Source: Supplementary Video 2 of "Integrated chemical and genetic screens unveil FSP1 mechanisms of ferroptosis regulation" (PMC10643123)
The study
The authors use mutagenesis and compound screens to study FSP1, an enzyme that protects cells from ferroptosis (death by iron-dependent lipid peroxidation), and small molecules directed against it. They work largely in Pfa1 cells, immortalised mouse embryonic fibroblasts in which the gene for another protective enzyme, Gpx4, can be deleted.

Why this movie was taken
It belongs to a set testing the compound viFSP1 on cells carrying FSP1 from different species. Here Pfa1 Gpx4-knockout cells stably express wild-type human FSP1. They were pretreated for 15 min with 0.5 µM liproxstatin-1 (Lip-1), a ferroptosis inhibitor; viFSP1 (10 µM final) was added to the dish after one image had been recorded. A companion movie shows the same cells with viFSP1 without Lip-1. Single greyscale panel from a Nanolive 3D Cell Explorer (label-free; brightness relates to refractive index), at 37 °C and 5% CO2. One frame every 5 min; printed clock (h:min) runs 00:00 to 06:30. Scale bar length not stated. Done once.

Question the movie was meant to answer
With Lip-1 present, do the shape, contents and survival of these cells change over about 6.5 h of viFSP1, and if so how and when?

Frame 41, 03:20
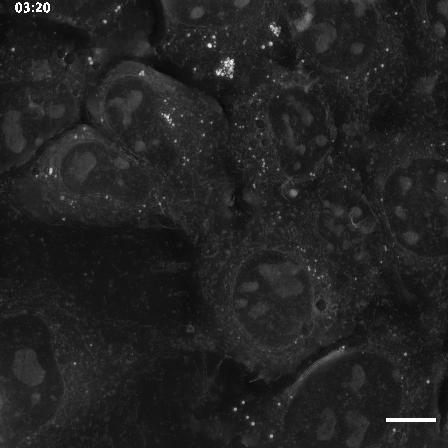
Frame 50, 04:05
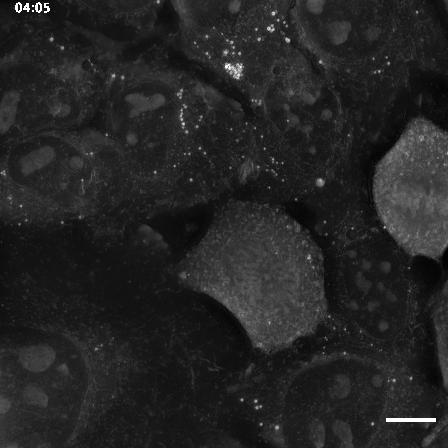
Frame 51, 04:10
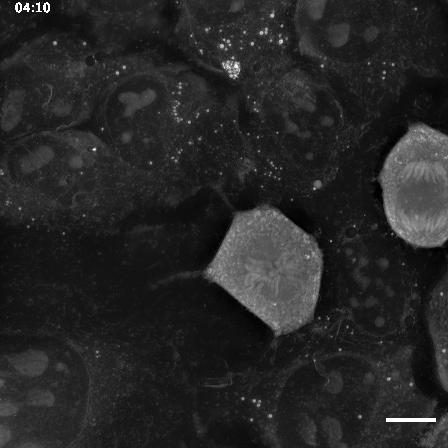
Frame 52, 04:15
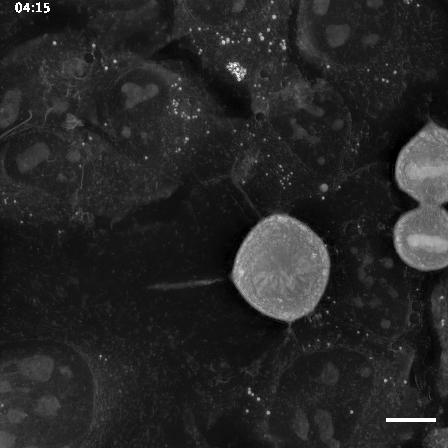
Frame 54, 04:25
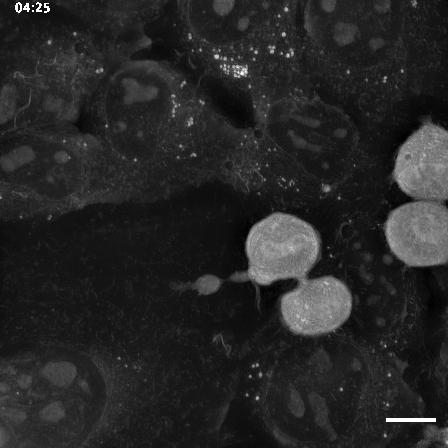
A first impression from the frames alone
Sisters from one division keep very different nucleolar numbers for hours. Seen: the upper daughter consolidates to a few elongated nucleoli by about 03:20. Her sister holds many small separate bodies that remain separate to 06:30, close to four hours after reforming. Known: small nucleoli that reform at NOR-bearing chromosomes usually coalesce in G1, and the sisters should carry the same NORs. Inference: coalescence is probably blocked or slowed in one sister by nuclear mechanics, chromatin tethering or rDNA activity, or chromosome segregation was unequal. The many-nucleolus sister is also the one that accumulates long-lived vacuoles, which may be coincidence.

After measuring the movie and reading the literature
Sister nuclei rebuild different numbers of nucleoli
In one of four readable pairs of sister cells, one nucleus shows about four nucleoli and the other about seven for over two hours, a kind of sister difference already counted and published in other cell lines.

Nucleoli dissolve in mitosis and re-form in each daughter around clusters of ribosomal genes, then fuse over hours. The first reader saw two daughters of a division at about 02:00 end with very different nucleolar numbers and suggested that fusion was blocked in one, or that chromosomes were shared unequally.

What could not be tested comes first: there is no depth, no nucleolar or chromosome marker, and no untreated movie. This is one pair, and its cause is inferred.

The difference is seen. The nuclei can be followed to the end, with the lower one blurred at frames 43-45. From frame 54 to 79 the upper sister has a median of 4-5 segmented bodies and the lower 6.5-7.5, with the lower ahead in 11 of 12 shared frames at each of three thresholds. Against this, frame 42 is reversed at all thresholds, where bright filaments cross the lower nucleus, and frame 47 at the loosest. A cruder segmentation failed on visible bodies and was dropped.

Two parts of the first account need correction. By eye, the upper sister already had few, elongated, partly joined bodies at 02:45-02:55, so the sisters seem to differ early. And the lower sister's bodies do not all stay apart: some form a lasting C-shaped chain, a doublet joins, and a lower pair touches late. Fusion is not fully blocked; whether it is slowed is untested. Total projected area is similar, 672 and 637.5 pixels, but for rounded bodies this would mean roughly 30% less volume in the lower sister, so equal content is not shown.

A difference this large appears in 1 of 4 readable pairs, two here and two in the rat FSP1 movie; the other three differ by about one or none. Four other opened movies gave no readable pair.

The source paper's text, Fig. 5, Supplementary Information and review file say nothing of nucleoli in the parts searched. Fig. 4 and Extended Data Fig. 5 were not opened before the calls ran out.

The premise that sisters should match is wrong in print. In HepG2 cells only 19-24% of daughter pairs had equal nucleolar numbers, as random pairing predicts, and most primary fibroblast pairs differed. Daughters also inherit unequal numbers of active ribosomal-gene clusters, and fusion continues beyond three hours after mitosis.

I put ordinary chance variation in re-formation and fusion at about 75%. The size of this gap against its three neighbouring pairs is the main point against. The vacuole link is a single coincidence. What remains new is one label-free example.

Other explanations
Unequal competent NORs (about 20% as a contributor, overlapping with the best explanation): for, UBF-positive NORs regularly differ between daughters, usually by one, rarely by up to 4 in the HeLa table, and the lower sister's nucleolar volume may be lower; against, no NOR marker, and the many-bodied sister is not the one with more area. | Projection or focus hides connections or merges bodies (about 8% as sole cause): for, display image only, blur at frames 43-45, reversal at frame 42; against, persists through movement and flattening of both nuclei at three thresholds. | Fusion slowed or blocked in one sister by nuclear mechanics or chromatin tethering (about 7%): for, chromatin retards coalescence in simulations, this nucleus is crowded by neighbours, and 3 of 4 readable pairs are more alike; against, its bodies do join. | Chromosome missegregation (about 4%): for, not excluded; against, no bridge or laggard seen at 5-min spacing. | viFSP1 or Lip-1 effect (about 3%): untestable without an untreated movie; both sisters shared the dish. | Identity swap at frames 43-45 (about 4%): for, the blur; against, many small bodies on both sides of the gap. The vacuole link is n = 1 and untested.

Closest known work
NEAREST: PMC2658736 (opened at passages; 2009). Same: the two daughters of a division differ in nucleolar number; only 19-24% of HepG2 pairs equal, matching random pairing; over 67% of primary fibroblast pairs differ. Differs: human cells, counted after fixation about 4 h after seeding mitotic cells, no drug. Left as new: only one label-free, time-lapse example in treated mouse fibroblasts. | PMC2475583 (opened; 2008): daughters receive unequal numbers of competent NORs; cites earlier work that nucleolar number is not heritable through mitosis. Differs: UBF foci in telophase, human cells. | PMC6879204 (opened at passages; 2019): nucleolar number falls through the cycle, fusion lasts hours. Differs: HeLa, no sister comparison in passages read. | PMC8613291 (opened at passages; 2021): simulation in which chromatin retards coalescence. | PMC2446407 (opened at passages): NOR positioning, no sister counts there. | PMC5705821 (not opened; abstract only): lamin B2 and nucleolar morphology.

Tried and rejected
Simple threshold over the median: missed bodies visible by eye, discarded. Complete block of fusion in the lower sister: rejected because bodies visibly join; slowing is not rejected. Gross difference in nucleolar content: not supported by projected area, but volume is unknown, so only weakly disfavoured. Drug effect: not testable. Replication at this size: not found, 0 of 3 other readable pairs.

